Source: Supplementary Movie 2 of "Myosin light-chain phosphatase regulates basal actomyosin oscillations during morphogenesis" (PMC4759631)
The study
The authors use live imaging of Drosophila egg chambers, genetics and mathematical modelling to study how non-muscle myosin-II and F-actin are controlled at the basal side of the follicle cells, the epithelial monolayer that surrounds the germline. They test the role of a myosin light-chain phosphatase subunit, Flapwing.

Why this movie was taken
It is the control, without a phosphatase mutation, for comparison with mutant follicle cells. It shows a live stage 10 egg chamber, dissected and cultured in medium, expressing Sqh-mCherry (red), the tagged myosin regulatory light chain; brighter red means more myosin. Single panel, one channel, viewed on the basal surface of the follicle cells. The methods give z-stacks of 11-12 slices at 0.42 µm intervals, shown as maximum projections for analysis, and one frame every 30 s; 49 frames would then span about 24 min. No clock or scale bar is visible in the two frames checked.

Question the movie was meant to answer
How do the amount and distribution of basal myosin in individual control follicle cells behave over time?

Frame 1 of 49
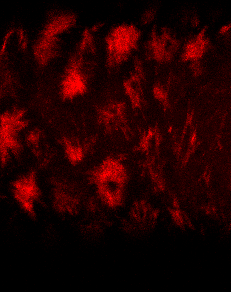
The follicle cells form an epithelial monolayer around the germline, with their basal surfaces facing outward against the basement membrane. Each basal cortex carries parallel actin bundles, and myosin-II pulls on them when its regulatory light chain, Sqh, is phosphorylated. From other work, Rho kinase drives this phosphorylation, while myosin phosphatase, whose catalytic subunit is Flapwing, reverses it. At stages 9-10, basal myosin is known to rise and fall over several minutes, largely out of step between neighbours, and the bundles act as a contractile corset that helps the growing egg elongate. This control will show how myosin behaves in single cells with the phosphatase intact.

At this moment the cells hold very different amounts of basal myosin. Several have dense Sqh-mCherry patches spread over the basal cortex, one with a small myosin-poor hole, while cells between them are nearly empty. Others carry only sparse, roughly parallel streaks, probably myosin along actin bundles. Such a mosaic is what unsynchronised cycling would produce, but stable differences between cells could look the same in one frame. Darkness toward the tissue margins probably reflects the chamber curving out of the imaged slices, so low signal there need not mean low myosin.

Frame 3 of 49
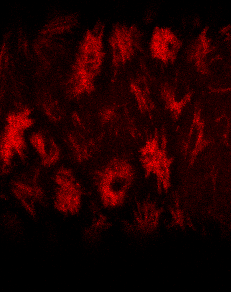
Individual follicle cells are loading and unloading basal myosin within about a minute, which argues that the mosaic seen at the start reflects unsynchronised cycling more than fixed differences between cells. In the centre-right part of the epithelium, one cell goes from sparse streaks to a dense Sqh-mCherry patch, while others fade. Along the lower edge, one cell dims as its neighbour fills. Opposite changes side by side cannot come from bleaching or a uniform focus shift.

This is probably too fast for new myosin synthesis, so the cells are more likely assembling existing myosin onto actin where Rho kinase activity prevails and releasing it where phosphatase wins. Fading cells thin to roughly parallel streaks, suggesting that some myosin remains on the bundles.

Distribution changes within a cell too: the ring-like cell's myosin-poor hole widens. An elongated patch near the upper edge also fills at one end as the other dims, but it is about as long as two cells, so this could be two neighbours in opposite phases. No cell has yet shown a full cycle.

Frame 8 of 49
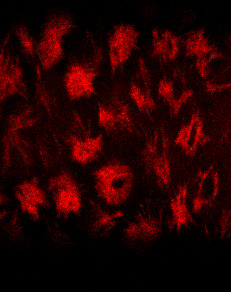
Follicle cells keep switching basal myosin on and off independently, and single cells now reverse direction within about two and a half minutes. One upper cell thins to faint streaks and then refills with dense Sqh-mCherry. A central cell fills from almost nothing, then starts losing myosin from one side. These reversals support cycling, probably because Rho kinase and phosphatase alternately gain the upper hand in each cell, although neither activity is visible here.

Loading cells go from streaks to patches, as in the cell near the upper left, while the bright cell at the left edge decays back to streaks. Existing actin bundles may therefore serve as tracks that recruit myosin again.

Regulation also varies within cells: a fading cell on the right keeps myosin longest at its lower end. In the elongated upper patch, myosin passes smoothly over about two minutes to the opposite end and condenses there, either as a shift within one cell or as hand-off between two neighbours. Not every cell cycles at this pace: one lower cell stays loaded throughout, and its ring-like neighbour refills around a persistent hole that had only transiently widened.

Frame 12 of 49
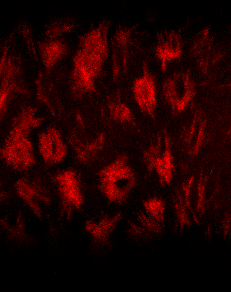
The follicle cells continue to assemble and release basal myosin on their own schedules, and one central cell now gives the clearest cycle so far. Having filled earlier, it loses most of its Sqh-mCherry within about 30 s, stays nearly empty, then begins refilling around a different spot. Recruitment is therefore not tied to one fixed site; probably Rho kinase activation re-emerges elsewhere in the cortex.

Neighbours need not alternate. Two adjacent left-hand cells load together from faint streaks, one leaving a myosin-poor centre, while the patch beside them fades. Several right-hand cells thin to parallel streaks over the same two minutes, which could be chance overlap or weak mechanical or signalling coupling.

The compact upper-left patch seems to extend upward as its original focus dims. The new signal lies about one cell spacing away, so an adjoining cell loading as this one unloads is more likely than redistribution inside one cell, although no membrane is marked. The ring-like cell and its lower neighbour remain loaded, so cycle times differ.

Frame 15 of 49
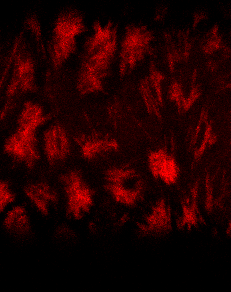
The follicle cells go on cycling, and two upper neighbours now swap states. Over about 90 s, one cell's dense Sqh-mCherry patch empties first from its middle, leaving parallel streaks along its sides. The cell above and beside it does the opposite: its streaks gain a small focus near the upper end, which spreads through most of the basal cortex within the last 30 s. Myosin probably remains longest on the actin bundles and is recruited again from a local start, although neither actin nor Rho kinase is visible here. A swap between neighbours fits mechanical coupling, but chance timing would look the same.

Loading is not always completed. A small patch in a central cell fades almost to nothing, so local activation can probably be cut short before myosin spreads. On the right, streaks condense into the brightest patch in the field.

The long-loaded ring-like cell now loses myosin around its persistent hole, a fall of about a fifth, so its loaded state is not fixed.

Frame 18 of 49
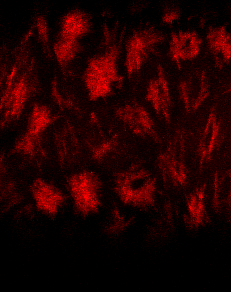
The follicle cells now show how asymmetric and fast single myosin pulses can be. The cell that held the brightest patch loses nearly all its dense Sqh-mCherry within about 90 s, mostly after the first 30 s, and is left with streaks. A nearly empty central cell gains a broad patch in the last 30 s, so a cell can probably recruit myosin over much of its basal cortex almost at once, without slow spread from a focus. Near the upper right, a streaked cell instead fills as a ring around a myosin-poor centre, so this pattern is not unique to the long-loaded ring-like cell.

That ring-like cell spreads its remaining myosin more evenly around its hole, but it does not regain its earlier level: the total stays at about two thirds to three quarters of that before the dip. Its partial unloading has paused, with coverage returning before amount.

The elongated upper patch empties to streaks at its upper end while its lower end becomes dense. This could be local assembly and release within one cell, or opposite phases in two adjoining cells; without membranes, the two cannot be separated.

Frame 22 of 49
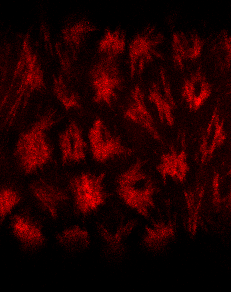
The follicle cells complete more pulses, and one earlier ambiguity now clears up. The elongated upper patch is probably two adjoining cells in opposite phases: the upper part refills from streaks into its own dense patch, while the lower one stays full for about a minute, then shrinks from its edges toward a central remnant, with a dim gap between them.

The central cell that had just gained a broad patch peaks within a minute and thins to streaks by the second, giving a nearly complete pulse in about two and a half minutes. To its left, another cell starts from two small Sqh-mCherry foci, which join along the cell's sides before filling in, so myosin recruitment can probably begin at several cortical sites.

On the upper right, streaks close into a bright ring as the ring-shaped cell above fades. The long-loaded ring-like cell recovers slightly and its dense neighbour holds its myosin.

Several lower-margin cells brighten together while the upper margin dims. The visible tissue edge advances there by about half a cell, so rolling of the chamber or a focus change probably accounts for much of this shared change.

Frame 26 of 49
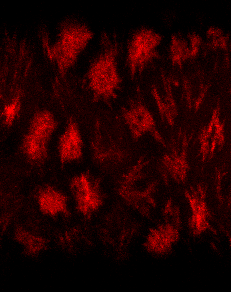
The follicle cells keep cycling, and the long-loaded ring-like cell finally unloads: over about 90 s its Sqh-mCherry falls to sparse streaks, so its slow pulse does end. Its dense lower neighbour stays loaded, so cells still differ in how long they hold myosin.

The lower of the two adjoining upper cells dims to a diffuse haze within 30 s, then refills densely in the last minute while the upper one thins to streaks. This rebound suggests that recruitment can resume before a cell is fully empty, probably as Rho kinase activity returns.

Ring patterns can end two ways. One left-central cell fills its myosin-poor slit and becomes solid, while the upper-right ring breaks into streaks. Holes are therefore not always permanently myosin-poor regions.

At the left edge, myosin along long streaks shifts to one end and condenses into a very bright focus, through sequential assembly or hand-off to a neighbour.

Lower-margin cells now change in opposite directions, so rolling alone cannot explain the margin changes.

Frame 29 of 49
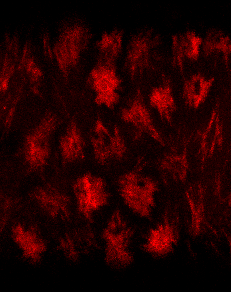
The follicle cells keep pulsing, and several now show how streaks become dense patches. On the upper right, two streaked neighbours load together over 90 s. In one, Sqh-mCherry fills the gap between streaks and gathers into a shorter, dense patch; in the other, a V of streaks closes into a ring. The compaction would fit myosin contracting the bundles, but selective loss from the streak ends could look similar.

The ring-like cell, which had just unloaded to sparse streaks, refills within 90 s around the same myosin-poor hole. The hole therefore outlasts the myosin around it, which suggests a lasting local feature of that cell's basal cortex. The dense cell farther to the left fades to faint streaks. At the lower margin, a nearly empty cell shows small foci and radiating streaks, then fills much of its basal cortex in the last 30 s. Sparse cells can therefore recruit again quickly.

In the adjoining upper pair, the upper cell reloads while the lower stays dense, so their earlier opposite phases were not obligatory.

The very bright left-edge focus disperses within 30 s, leaving a streak, so extreme local accumulation is also short-lived.

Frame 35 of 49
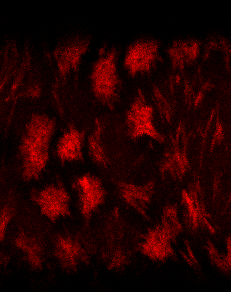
The follicle cells keep cycling, and one central-left cell now shows a whole pulse in about three minutes. Sqh-mCherry fills the space between its V of streaks within a minute, then is lost from one side inward, leaving a crescent and finally a faint streak. Loading and release are thus patterned differently within one cell, probably because phosphatase gains the upper hand locally before it prevails throughout.

Two cells to the upper right swap states. One thins to edge streaks for about a minute, then refills densely; the other compacts, then decays to parallel streaks as its neighbour fills. Mechanical coupling could explain this, but three adjoining left-hand cells all become loaded, so alternation is not a rule.

The ring-like cell peaks about a minute in and then unloads again. Its long-lived hole opens into a notch at its margin, and the remaining myosin shrinks to a streaked wedge, so this once long-loaded cell now empties about four and a half minutes after its previous low. The dense cell beside it narrows only slightly, remaining a slow cycler. A lower-right cell partly empties and refills, again showing rebound before complete unloading.

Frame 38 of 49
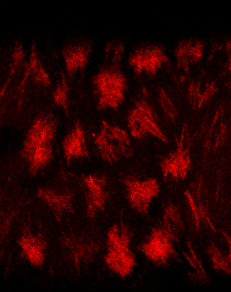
The follicle cells keep pulsing independently, and the formerly ring-like cell, left as a streaked wedge, now rebounds: Sqh-mCherry fills it densely over about 90 s, without an enclosed hole this time. Residual myosin on bundles may therefore act as the scaffold for the next pulse, probably because Rho kinase activity returns before unloading finishes.

To its left, two adjoining loaded cells do the opposite. One holds its patch for 30 s, then loses myosin from its upper side until a thin oblique band remains; the other fades more gradually, keeping myosin longest along one streak. Below them, a faint cell fills from its outer end inward toward the field centre, while the cell beside it empties. Release and recruitment thus both proceed directionally within a cell.

In the centre, a mostly empty area gains a ring around a myosin-poor middle in the last 30 s, as the dense cell beside it opens gaps and shows streaks. Rings can therefore appear during either loading or unloading. A lower-right cell stays dense throughout, so cycle times still differ.

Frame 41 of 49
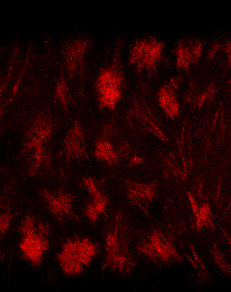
The follicle cells keep pulsing, and the central cell that had just formed a ring now shows loading running straight into release. Its Sqh-mCherry fills the hole within 30 s, then retreats to a compact patch on one side over the next minute. Here the ring was an early stage of loading, and the whole cortex stayed covered only briefly.

At the lower margin, a faint cell fills broadly within a minute. Its loaded neighbour holds for 30 s, then drops to streaks, and the next dense cell thins to an oblique band. The formerly ring-like cell, which had rebounded from a wedge, decays to streaks again, only about three minutes after its last low, so a cell that once held its myosin for many minutes now cycles as fast as the others.

On the upper right, parallel streaks fill into a dense patch as the gapped cell beside them loses all but its streaks. Several left-hand cells fade together, but loading elsewhere rules out bleaching as the main cause. Probably kinase and phosphatase balance shifts cell by cell, with bundles retaining myosin longest.

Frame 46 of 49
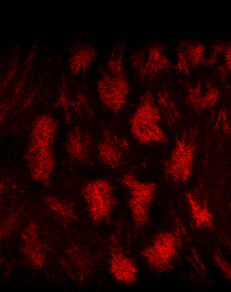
The follicle cells keep pulsing, and a swap between two central-right neighbours shows streaks acting as a starting frame for recruitment. One cell keeps only oblique streaks for a minute, then gains a Sqh-mCherry ring within 30 s, with its persistent streak along one edge, and fills most of it over the next minute. As this begins, the cell beside it loosens from a compact patch into parallel streaks. Mechanical coupling could link them, but a third neighbour below also fills from streaks over about 90 s, and the formerly ring-like cell and its slow-cycling neighbour load together and remain loaded.

The bright upper-central cell fades to haze over a minute, stays low for about 30 s, then refills broadly. The central cell with a compact patch nearly empties before regaining a weak one. Such quick returns suggest that release leaves cells ready to recruit again, probably once Rho kinase outpaces phosphatase.

The elongated left-hand cell reloads along its length, so its earlier fading was reversible and not bleaching. At the lower margin, two dense cells decay while the emptied cell beside them refills mainly at its outer end.

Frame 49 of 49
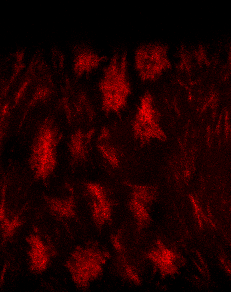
The follicle cells end the movie still pulsing. The central-right cell that had filled from a ring stays densely loaded, narrowing only slightly. The cell below it, which had filled from streaks, is the one that unloads: it stays dense for 30 s, loses most of its Sqh-mCherry in the next 30 s, and ends as a haze with faint streaks. The formerly ring-like cell and its neighbour, which loaded together, now also unload together, more gradually, one with a thin line along its upper edge and the other to an oblique band.

Two pairs of neighbours swap states. At the lower margin, a hazy cell fills broadly over the last minute as the dense cell beside it breaks into remnants. Near the upper edge, a streaked cell fills almost completely in the last 30 s as its neighbour empties. Several right-hand cells fade together; a slight tilt could contribute, as could local coupling.

Over about 24 min, then, control cells show repeated, reversible and largely unsynchronised pulses, with most cells peaking again after 4-5 min. This fits kinase-driven assembly balanced by intact phosphatase, but the mutant comparison is needed to test Flapwing's role.

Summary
Follicle cells form an epithelium whose basal actin bundles are pulled by myosin-II. From other work, Rho kinase promotes myosin assembly and activity by phosphorylating Sqh, and Flapwing phosphatase opposes it, allowing the basal corset to shape the growing egg. Here only Sqh is visible.

At 0 min, densely loaded cells lie among streaked or nearly empty ones. Over the first 5.5 min this mosaic rearranges as cells gain and lose myosin. One central cell rises from nearly empty at 8 min to a peak at 9.5 min and is back to streaks by 11 min; another pulses between about 14 and 17 min. The ring-like cell stays loaded, with partial dips, until it unloads at about 12.5 min. It then cycles faster: it refills around the same hole by 14-15 min, shrinks to a streaked wedge at 17 min, refills by 18.5 min, empties at 20 min, refills by 22 min and is fading at 24 min. Unloading often leaves parallel streaks, probably myosin on bundles, from which dense patches can re-form. Reloading late in the movie argues against bleaching as the main cause of dimming.

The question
In control cells, basal myosin rises and falls repeatedly and reversibly. Following 20 cells after drift correction, the time from one peak to the next is typically 4-5 min (median 4.5 min, taking 30 s per frame), with about 2 min of rise and 2 min of fall. Away from the lower margin, signal drops to about 12-42% of each cell's peak, background included. Neighbours are barely more in step than distant cells, so the pulses are essentially unsynchronised, although some adjoining pairs load together or swap. Some cells hold myosin longer at times. Distribution alternates among sparse streaks, rings, partial patches and broad coverage, and often shifts directionally within a cell.

The movie answers the question clearly for recurrence and distribution: frames 16-24 and 28-36 show pulses, and the ring-like cell (frames 24-49) shows repeated unloading and reloading. Amplitudes are less certain because membranes are unmarked and the chamber rolls or shifts in focus, so the visible lower edge advances by about one cell and margin cells appear partly for that reason. It cannot by itself show what Flapwing does.

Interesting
1. Myosin-poor holes appear during loading and unloading. One lasts about 14 min and returns in the same place after its cell has unloaded, so it is probably a lasting structure and not a stage of the pulse. It could be a gap in the bundles, a zone of low Rho activity or a site of basal adhesion. In this study's two-colour control movie, one such hole is also dim for Lifeact-marked actin, which favours a gap in the actin, but that is one cell. Imaging Sqh with F-actin, a Rho sensor and an adhesion marker would separate these.

2. Cells often reload from residual streaks. Bundle-bound myosin may seed the next pulse, giving the cortex a short memory. Actin is not marked here, but in the two-colour control movie fine Sqh structure coincides with Lifeact. I am moderately confident; what is untested is whether residual myosin, rather than the actin itself, starts the reload. Local photobleaching or bundle ablation would test this.

3. Cells toward the right of the field more often carry thin streaks than dense patches; the texture there is the most streak-like in 45 of 49 frames. Contractility may be graded along the chamber: basal myosin oscillation is reported to start anteriorly and spread posteriorly through stages 9-10 [PMC7961075]. Confidence is low: curvature or focal depth could contribute, right-hand cells briefly fill as much as others near 3-4 min, and the axis is not marked. Whole-chamber imaging with membrane and anterior-posterior landmarks, normalising for depth, would test it.

